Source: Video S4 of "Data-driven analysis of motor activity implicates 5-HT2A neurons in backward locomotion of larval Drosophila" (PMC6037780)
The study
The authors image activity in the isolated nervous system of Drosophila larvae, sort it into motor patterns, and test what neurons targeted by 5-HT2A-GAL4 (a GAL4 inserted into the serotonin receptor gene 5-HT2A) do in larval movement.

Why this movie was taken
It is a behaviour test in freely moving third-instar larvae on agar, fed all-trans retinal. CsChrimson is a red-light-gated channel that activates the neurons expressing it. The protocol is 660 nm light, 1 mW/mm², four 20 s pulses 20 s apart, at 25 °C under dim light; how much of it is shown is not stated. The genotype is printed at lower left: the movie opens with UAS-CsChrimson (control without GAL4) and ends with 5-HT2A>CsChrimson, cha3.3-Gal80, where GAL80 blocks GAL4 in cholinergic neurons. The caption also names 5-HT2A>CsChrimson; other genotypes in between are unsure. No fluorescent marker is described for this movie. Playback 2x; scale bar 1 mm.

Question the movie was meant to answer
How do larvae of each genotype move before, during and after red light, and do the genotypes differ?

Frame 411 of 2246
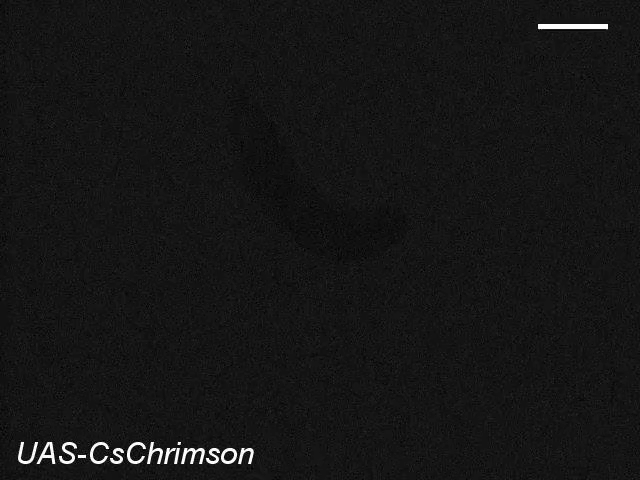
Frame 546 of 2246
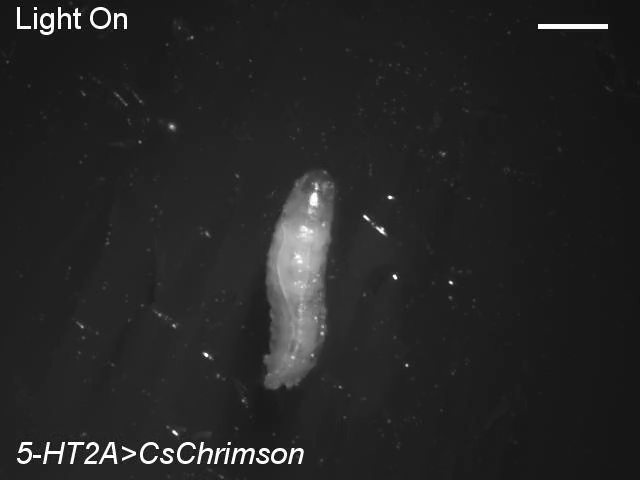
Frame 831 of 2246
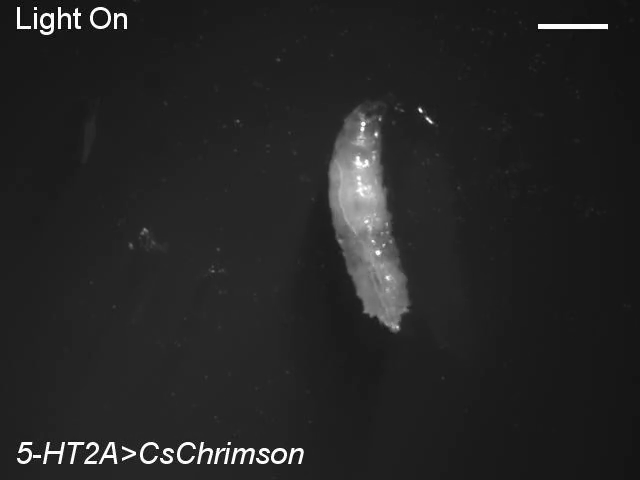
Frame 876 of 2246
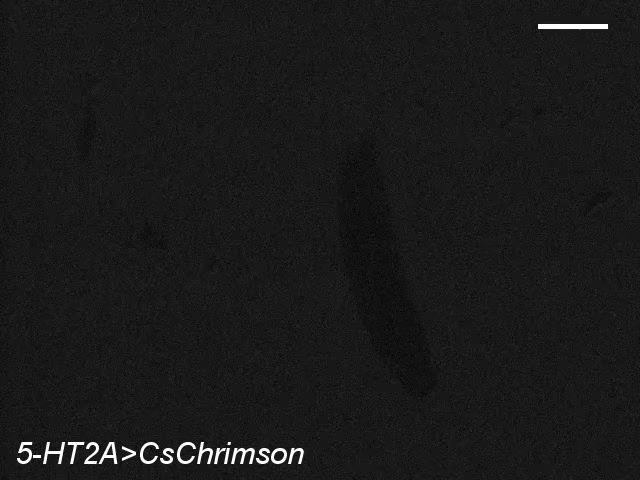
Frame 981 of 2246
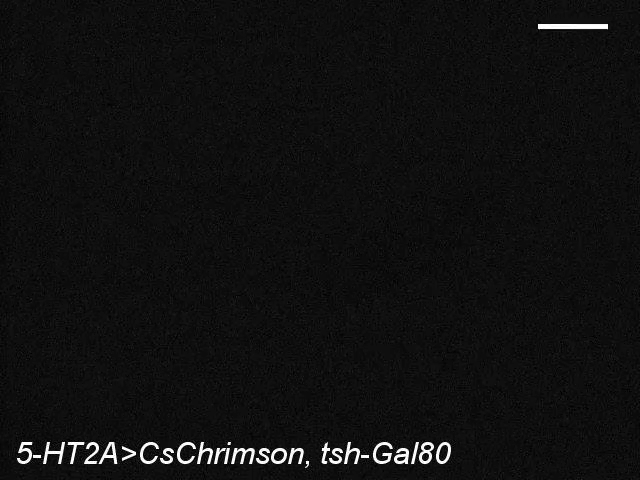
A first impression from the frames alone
Red light switches the 5-HT2A-GAL4 larva into sustained tail-first crawling, and each GAL80 line is associated with loss of the reversal. Seen: only this larva retreats, about 7.5-8 mm in about 13-14 discrete strides. Control, tsh-Gal80, cha-Gal80 and cha3.3-Gal80 larvae move forward and steer in sampled lit views. Inference: driven 5-HT2A-GAL4 neurons recruit the patterned head-to-tail wave programme rather than simply stopping or contracting the body, and targeted cholinergic and tsh-expressing cells are both needed. The simplest shared candidate is a cholinergic nerve-cord population, but the two blocks could remove different cells, including sensory ones. Firing these cells says nothing yet about the receptor itself. One larva per genotype.

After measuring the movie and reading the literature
Red light makes one larva crawl backward
When red light switched on a chosen set of nerve cells, 1 of 1 fly larva crawled tail-first about 8 mm in about 14 thrusts, while the control and three larvae with part of that cell set blocked (4 of 4) went forward, which is the result the source paper reports and plots with many animals.

First, what was not shown. A clean forward-to-backward switch was not: in the dark frames the larva bends and drifts slightly headward before light and is still afterwards, with weak registration. Head-to-tail wave order was not resolved at every fourth frame. No other opened movie tests the effect: S5 and S6 use blue light and Shibire. The movie has one larva per genotype, and GAL4-alone and retinal-free tests with CsChrimson were not found in the paper.

What is seen. A larva normally crawls head-first and backs away when its contraction waves run the other way. The stage followed the animal, so I registered agar debris and measured travel along the body. Under red light 1 of 1 5-HT2A>CsChrimson larva moved 8.2 mm tail-first in 14 thrusts, backward in 15 of 15 time windows. The spiracle end leads. The control and the tsh-, cha- and cha3.3-Gal80 larvae, 4 of 4, moved forward 7 to 15 mm, with 12 of 15, 14 of 14, 10 of 14 and 12 of 14 windows forward. One cha3.3 window was backward, and cha and cha3.3 larvae drew back 0.8 and 0.6 mm at the body centre during bends; their tails never backed up more than 0.25 mm.

What is already reported. The source paper says light increased backward peristalsis, that each GAL80 reduced it, and that cholinergic nerve-cord cells including Seta and Leta are implicated. Figure 6b plots all these genotypes with 8 to 22 larvae per row. Figure S5 maps expression, Figure 6c and S6 give mosaics, and Figure 7 gives silencing and a receptor mutant without significant change. Most follow-ups proposed by the first reader were done.

What the figure corrects. UAS controls sometimes reverse in red light, and tsh- and cha-Gal80 larvae return to about that level, not to zero. cha3.3-Gal80 larvae almost never reverse, but nor do cha3.3-Gal80 larvae without GAL4, so background may matter (inference). Some 5-HT2A>CsChrimson larvae barely reverse. 'Both are needed' is too wide: GAL80 shows only that suppressed cells are required for this light-driven increase, and the blocks may remove different cells.

Other cholinergic neurons, MDN and AMB, drive the same behaviour. Verdict: real, but it is the movie's intended result and the paper's own conclusion; nothing new remains.

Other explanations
1) Red light alone is aversive: control goes forward here (0 of 15 windows backward), but UAS controls in Fig. 6b reverse at a score near 0.3, so it supplies a baseline; 0.05 as main cause. 2) Chance in one larva: the movie cannot exclude it; Fig. 6b with 8-22 larvae per row does; 0.03. 3) Stage motion: excluded by debris registration; below 0.01. 4) GAL4 background or light without channel gating: GAL4-alone and retinal-free tests for CsChrimson not found in the paper and cannot be run here; GAL80 rows carry GAL4 and UAS without the increase, which argues against GAL4 background; 0.03. 5) tsh and Cha GAL80 remove different cells, sensory or ascending ones included: not excluded, Fig. S5 shows only the central nervous system; 0.3 as a contributor. 6) cha3.3-Gal80 background lowers reversals by itself: supported, since cha3.3-Gal80 with UAS and no GAL4 is already near zero, and cha-Gal80 with UAS and no GAL4 is also low; this weakens those lines as evidence.

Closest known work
Nearest: PMC6037780 (source, passages and figures opened): same movie, genotypes, effect and inference, with statistics, expression maps, mosaics and silencing; nothing is left as new. PMC7605633 (passages read): AMB cholinergic subesophageal neurons drive robust backward locomotion with CsChrimson; same behaviour and GAL80 logic, different cells; lists the source paper in its references. PMC6097840 (passages read): cholinergic MDN brain neurons switch larvae from forward to backward; different cells. PMC12463391, PMC8134441, PMC6572865 (not opened; search openings only): anterior Wave neurons and interneurons of backward waves.

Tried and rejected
Raw image position (stage follows the larva). Head-tail timing and width kymograph for wave direction: inconclusive, lags 0-1 steps, tsh 0 or -1. Dark tracking: weak registration, and frame 901 lies past a cut, so it was dropped. Automated travel in S5/S6: no usable frames in the first S5 lit period, false caption detections and unreliable axis sign after that; numbers not used.

